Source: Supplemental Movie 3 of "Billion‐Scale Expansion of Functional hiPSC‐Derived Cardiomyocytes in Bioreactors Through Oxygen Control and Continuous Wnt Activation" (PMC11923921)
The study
The authors differentiate human induced pluripotent stem cells into cardiomyocytes (hiPSC-CM), then culture these in stirred-tank bioreactors with CHIR99021, a small molecule that activates Wnt signalling, and compare inoculation strategies, oxygen levels and vessel sizes.

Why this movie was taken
It documents the cells after 11 days in the condition called STB. Cells were inoculated as single cells into a 0.2 L stirred bioreactor, where they form 3D aggregates, with CHIR99021 added and oxygen not controlled (95% air, 5% CO2). Companion movies show cells before this culture step and under other culture conditions. Single panel, greyscale transmitted-light view with black side borders; no fluorescent marker or colour. The large, rough-textured bodies are cell aggregates; the small dots scattered between them are not identified by the paper. Scale bar 200 µm. No clock is printed, and the frame interval, playback speed and which hiPSC line was used are not stated.

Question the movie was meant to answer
What, if anything, do the aggregates do on their own after this culture period?

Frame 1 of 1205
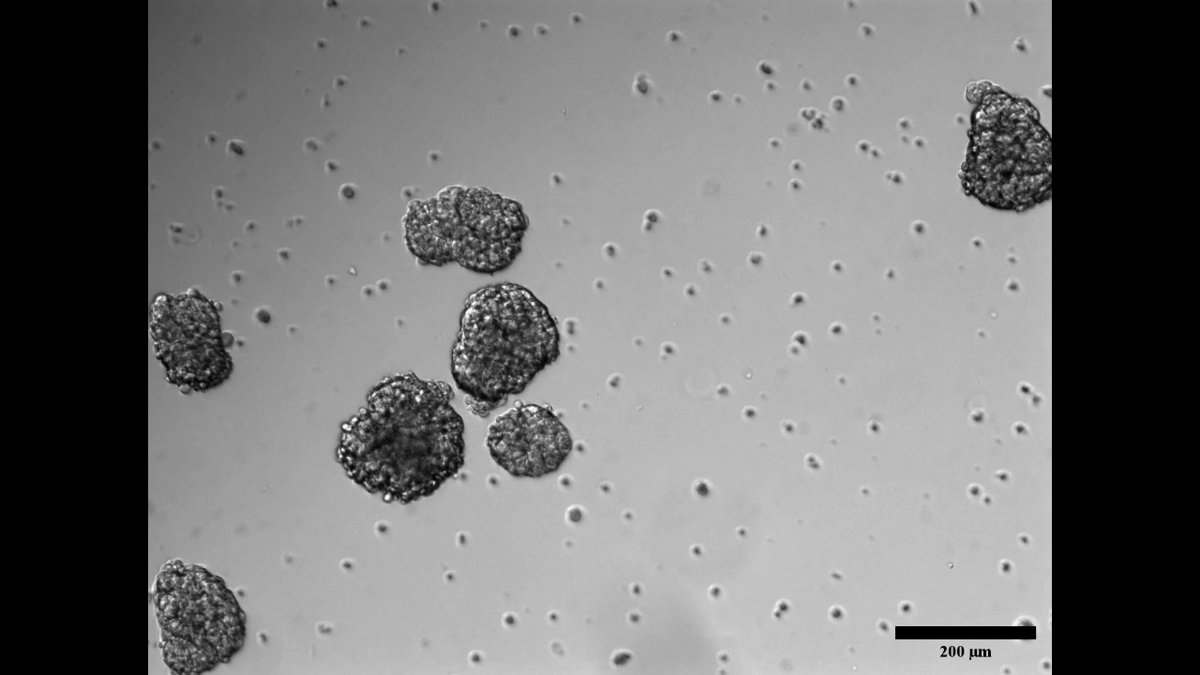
These aggregates are small balls of human cardiomyocytes, built by single cells that stuck together in the stirred tank. In other hiPSC-CM cultures, immature cardiomyocytes need no nerve or electrode to beat: their membranes drift to threshold, calcium enters and releases more from internal stores, and the sarcomeres shorten. Cadherin junctions carry the force between cells and gap junctions pass the depolarisation on, so a whole aggregate can contract as one.

CHIR99021 inhibits GSK3, which stabilises β-catenin and, in earlier work, pushes these cells to divide. Dividing cardiomyocytes partly dismantle their sarcomeres, so the movie asks whether 11 days of this treatment leaves excitation, contraction and coupling intact.

The cells have formed compact bodies roughly 120 to 180 µm across, with rounded cells bulging at the rims. One aggregate is waisted, and another carries a lobe on its upper side, probably from two aggregates fusing, though uneven growth could give the same shape. The darkest one is probably just thicker; its opaque centre alone does not show a dying core. The scattered dots may be unincorporated or shed cells, or debris, and their viability cannot be judged. A single frame cannot show beating, so contractile state remains open.

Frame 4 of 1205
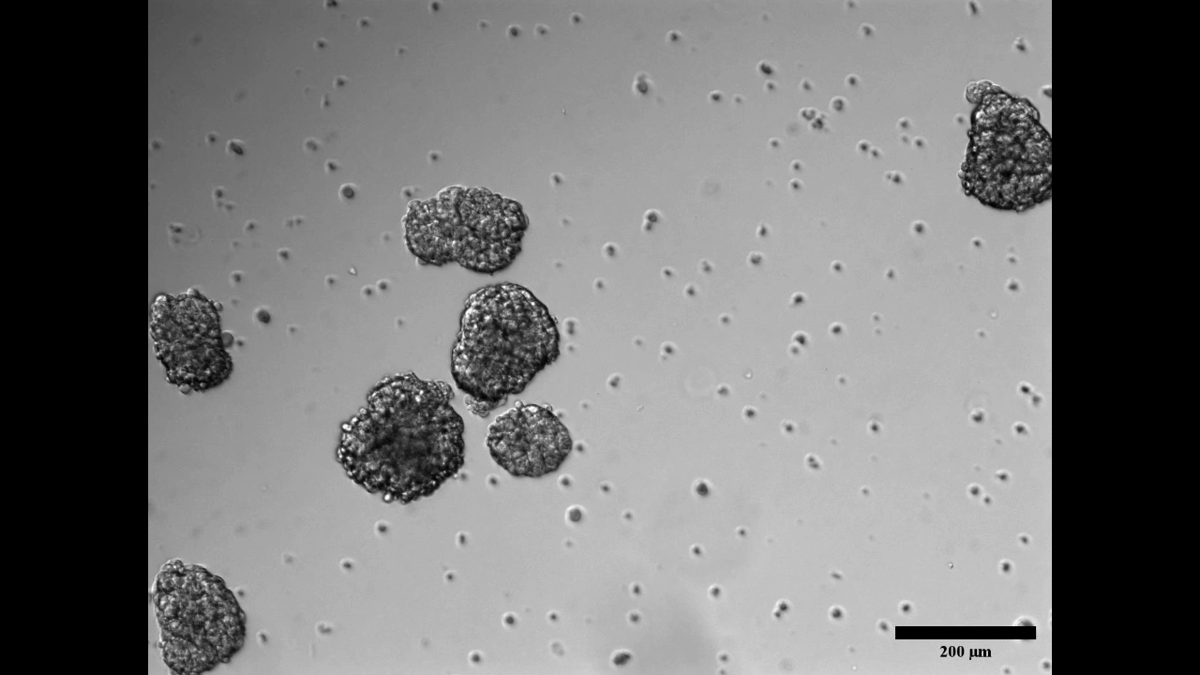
The aggregates show no movement across these three frame steps, but this says almost nothing about beating. Frames 1 and 4 are so alike that they are probably the same camera picture repeated, so even a moving aggregate would look frozen. A still aggregate could also be in either phase of a beat: in other hiPSC-CM cultures, cells rest between beats while the pacemaking cells drift back to threshold, and they also hold their shortened shape briefly while calcium keeps the sarcomeres active. Because the frame interval is unknown, none of this can be converted into a beat rate.

The scattered dots should be a useful reference once the picture changes. If an aggregate later pulls inward and recoils while nearby dots stay put, its own cells are the likely source of the force, rather than drift or stage movement.

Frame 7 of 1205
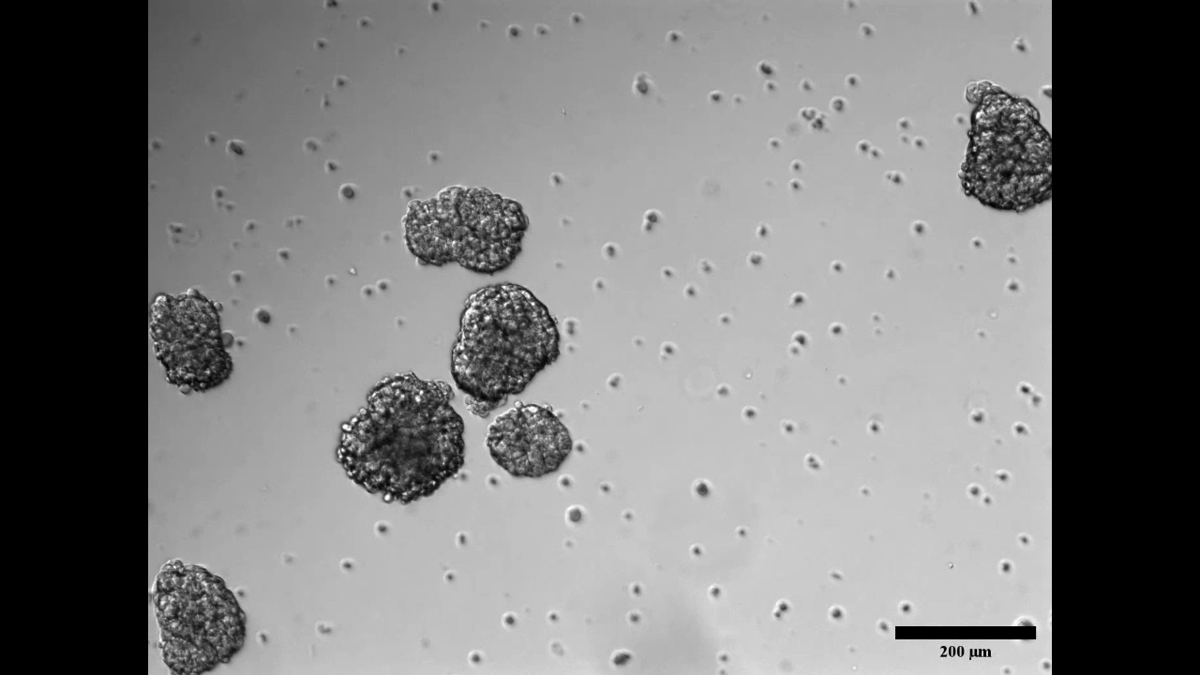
The aggregates are still, though not necessarily at rest. None shortens or lengthens by frame 7: the rounded cells on the rims keep their places, and the gaps between the three clustered aggregates neither open nor close. The surrounding dots are equally still, so no drift is hiding a small movement.

Stillness has two opposite readings in a cardiomyocyte aggregate. Its cells may be relaxed between spontaneous beats, with calcium back in its stores, or they may be holding a shortened shape near the peak of a beat. The two-lobed aggregate shows a dark crease between its lobes, which could be its resting form or the cells there being pressed together; only a later change can tell. Cells too weak to deform the aggregate, or not firing at all, would also look like this, so the stillness is not evidence that CHIR99021 treatment has silenced the cells.

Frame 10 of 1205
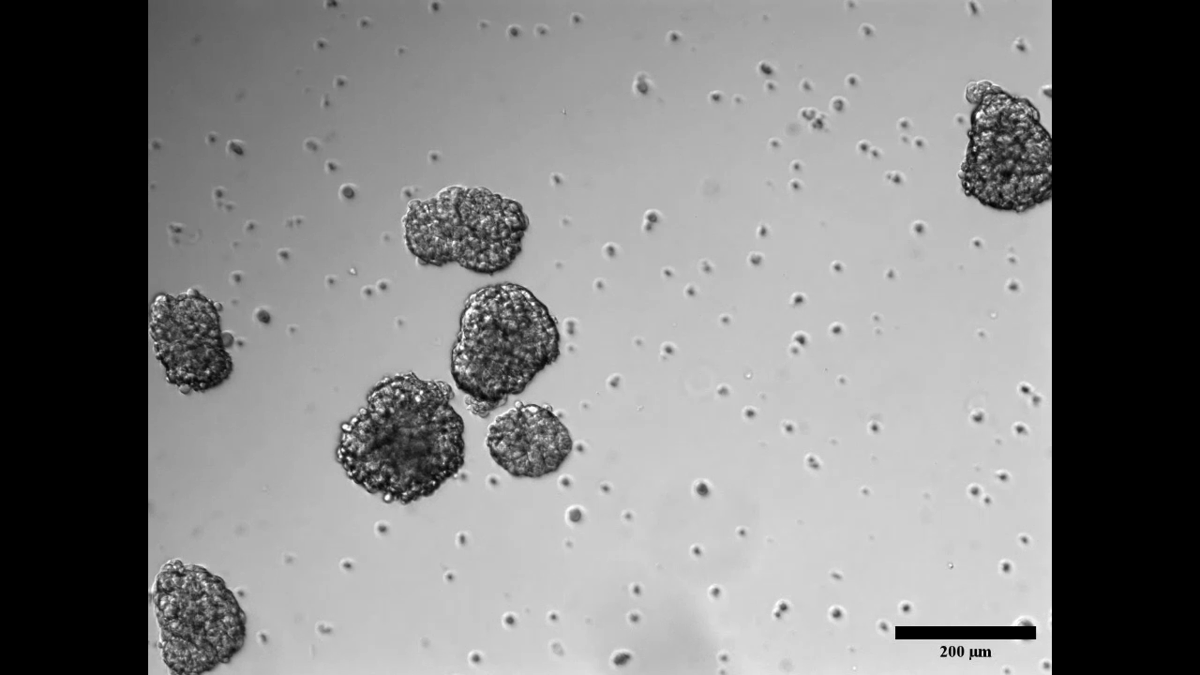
The aggregates are still motionless at frame 10. The left-hand waisted aggregate keeps the same width above and below its waist, the small cells protruding from its rim stay in place, and the darkest aggregate holds its outline and internal texture. The two-lobed aggregate keeps the dark crease between its lobes, and the neighbouring dots are just as still.

No aggregate has been seen to change phase, so none can yet be called relaxed or contracted. The aggregates are not visibly touching across most of the field, so they have no obvious electrical link and would probably each keep their own rhythm. Some could be resting while another holds a contraction. Slow beating, contraction too weak to see, or no firing all still fit, and the unknown frame interval means this stretch may be very brief.

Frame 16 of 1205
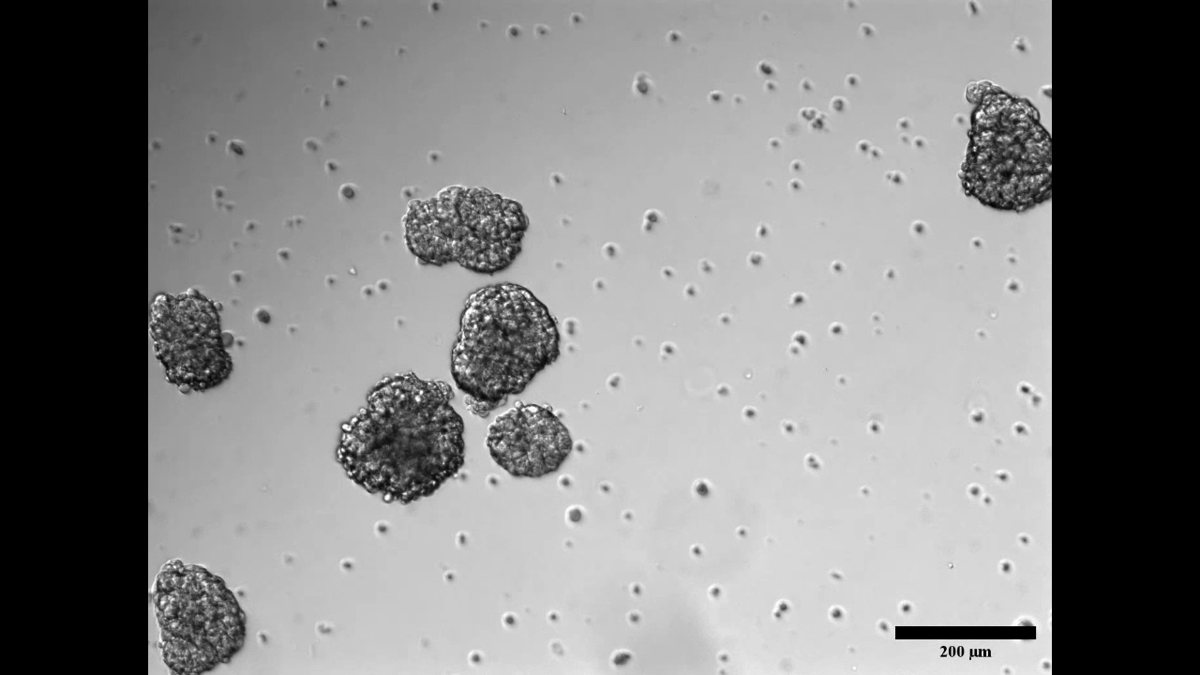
Most aggregates are unchanged at frame 16. The waisted aggregate at the left edge keeps its length and width, the rounded cells attached to its rim stay in place, and the darkest aggregate and its two close neighbours hold their outlines and spacing. In the two-lobed aggregate the cells beside the cleft shift by no more than about a tenth of a micrometre, too little to call a movement.

The state of each aggregate therefore stays open. Between beats, cardiomyocytes return calcium to their stores and out of the cell, so the sarcomeres relax and the aggregate regains its resting shape; a long pause of this kind would look like this. So would a contraction that has not yet let go, cells that do not fire, or cells that shorten too weakly to deform the aggregate. The shapes seen here cannot yet be used as a resting baseline.

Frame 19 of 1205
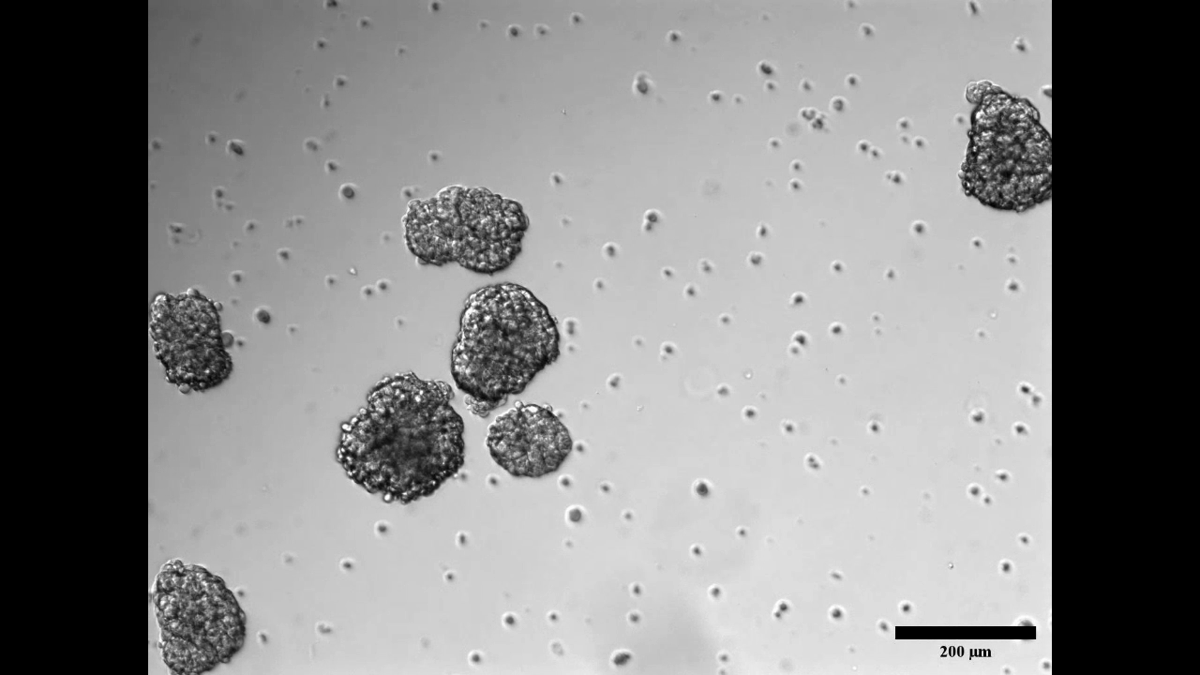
The two-lobed aggregate may be starting to let go of a contraction. By frame 19 the cells around its cleft and along the larger lobe have shifted outward by a few tenths of a micrometre, and the dark crease is slightly softer, while nearby dots do not follow. This direction would fit calcium leaving the cytosol and sarcomeres lengthening, but the change is too small to be sure of.

The other aggregates show no change: the waisted one keeps its length and the small cells on its rim, and the darkest one keeps the notch near its top and its distance from its neighbours. Stillness at the surface cannot rule out electrical activity in them. A cardiomyocyte can depolarise and cycle calcium with little visible shortening if its sarcomeres are sparse or poorly aligned, and unlabelled transmitted light reports only movement.

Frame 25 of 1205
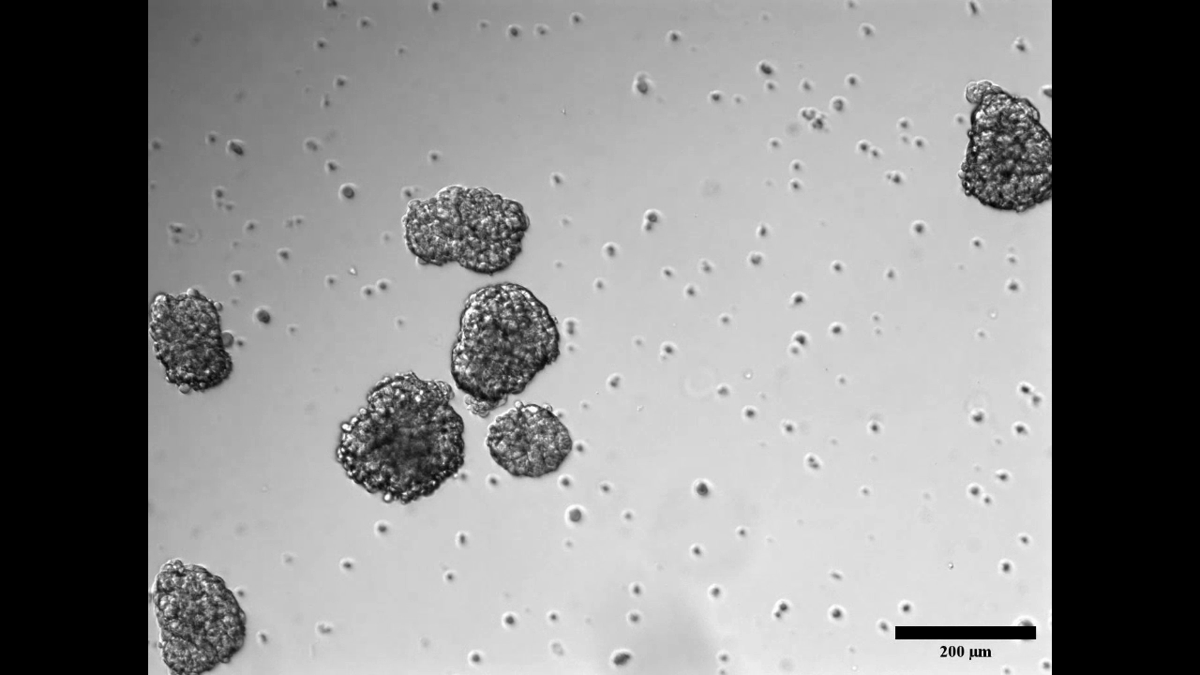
The two-lobed aggregate is relaxing. By frame 25 its larger lobe has moved outward by roughly a micrometre at the free rim, the dark crease between the lobes is softening and the cells beside it are spreading apart. The movie therefore probably opened with this aggregate already contracted, and its sarcomeres are now lengthening as calcium is pumped back into stores and out of the cell. The picture brightens overall in these frames, but the neighbours and dots keep their positions, so exposure alone does not explain the shift.

The darkest aggregate and its close neighbours hold their outlines and spacing, and no other aggregate moves with the two-lobed one. That fits separate bodies with no visible electrical link. Fusion or rounding up would not explain the change, because in other cell aggregates these usually take hours and would not spread the lobes.

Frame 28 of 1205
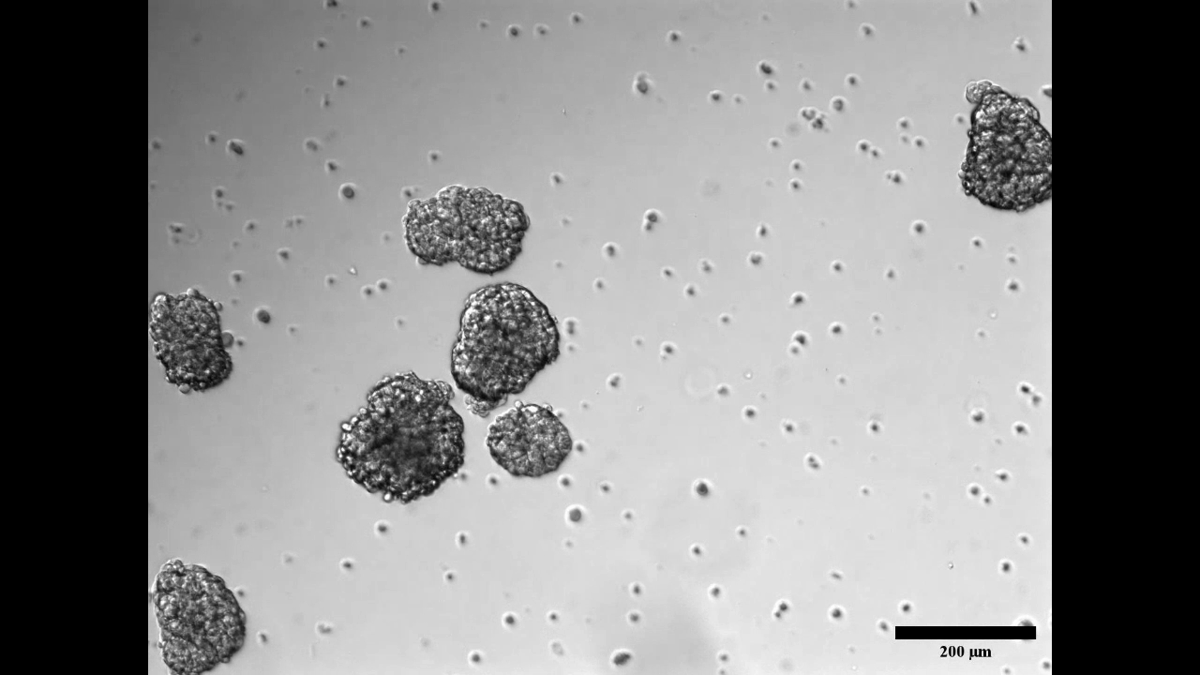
The two-lobed aggregate continues to relax and is past the halfway point by frame 28. The larger lobe's rim keeps moving outward, the crease between the lobes fades, and the surface cells there regain a more even spacing. The return is smooth and runs over many frames, as expected when cells lengthen while calcium is removed. It involves the whole larger lobe rather than single cells, so the cells there are probably working together.

The waisted aggregate keeps its width and the rounded cells on its rim, and nearby settled dots stay in place too, so drift is not producing the change. The rim cells of these aggregates stay attached without visible blebbing or detachment, so there is no sign of active cell shedding over this interval, although shedding could be too slow to catch here.

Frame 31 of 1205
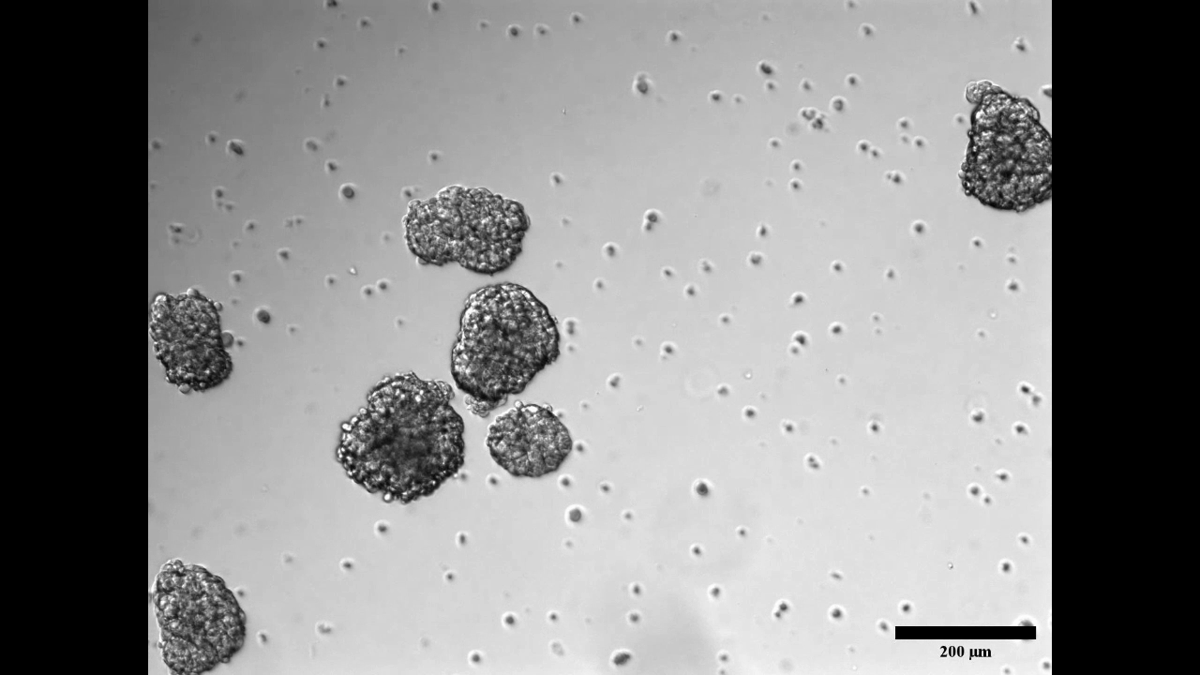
The two-lobed aggregate is completing its relaxation. By frame 31 about three quarters of its shape change has been reversed: the crease has nearly gone and the larger lobe is close to its full extent. The remaining change is slowing, which fits the last calcium being cleared and the stretched tissue settling elastically.

The other aggregates stay still. The rounded cells around the darkest aggregate keep their positions, including the bright one at its lower edge, and the waisted aggregate holds its length and the cell attached to its side. Both keep their distance from the settled dots. A synchronous beat would draw many rim cells together toward the interior and then release them, because junctions pass both force and depolarisation through the tissue. Nothing like that appears in these aggregates, which may be between beats, too weak to deform visibly, or not firing.

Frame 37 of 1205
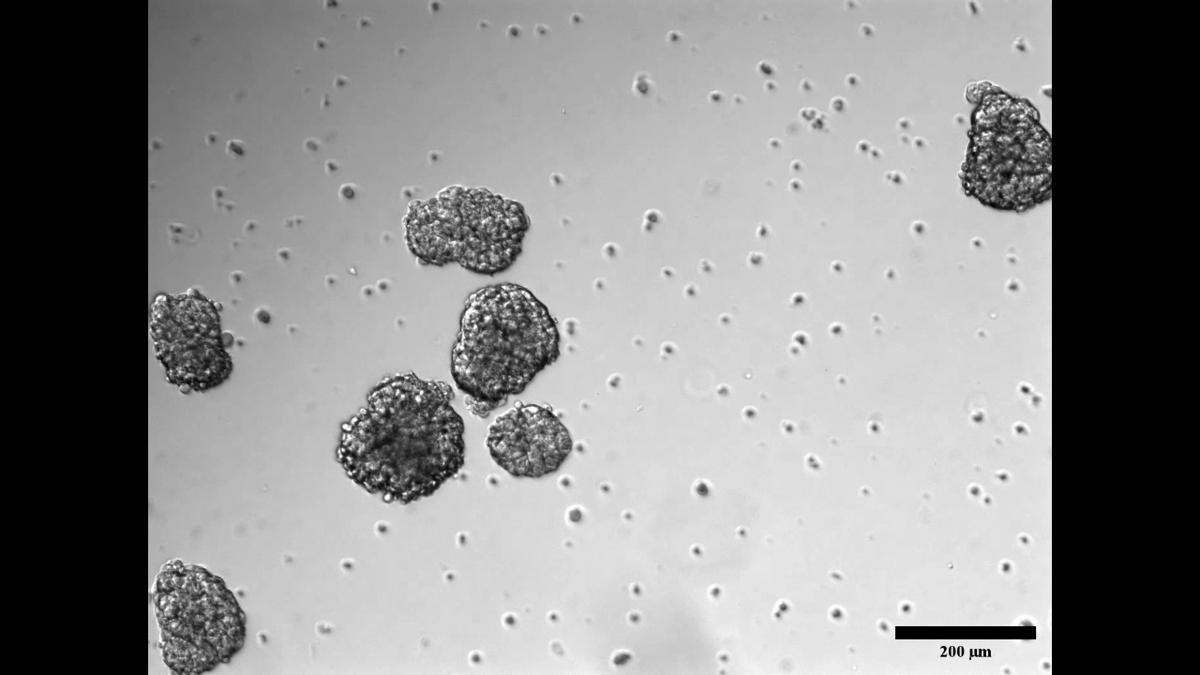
The two-lobed aggregate is almost fully relaxed by frame 37, with only a slight further outward shift of its larger lobe. Its cleft remains, now with an even surface across it, so the cleft is part of the aggregate's resting shape while the dark crease belonged to the contracted one.

In other hiPSC-CM cultures, a contraction and its relaxation usually take a few hundred milliseconds to about a second, because the sarcomeres relax only as calcium is pumped back into stores and out of the cell. The relaxation seen here, from its start to near completion, took roughly 25 frames. A beat therefore spreads over many consecutive frames of this movie.

The darkest aggregate keeps its ragged rim and its gaps to both neighbours, and the most isolated aggregate holds its outline against the settled dots, with neither a pull inward nor a recoil.

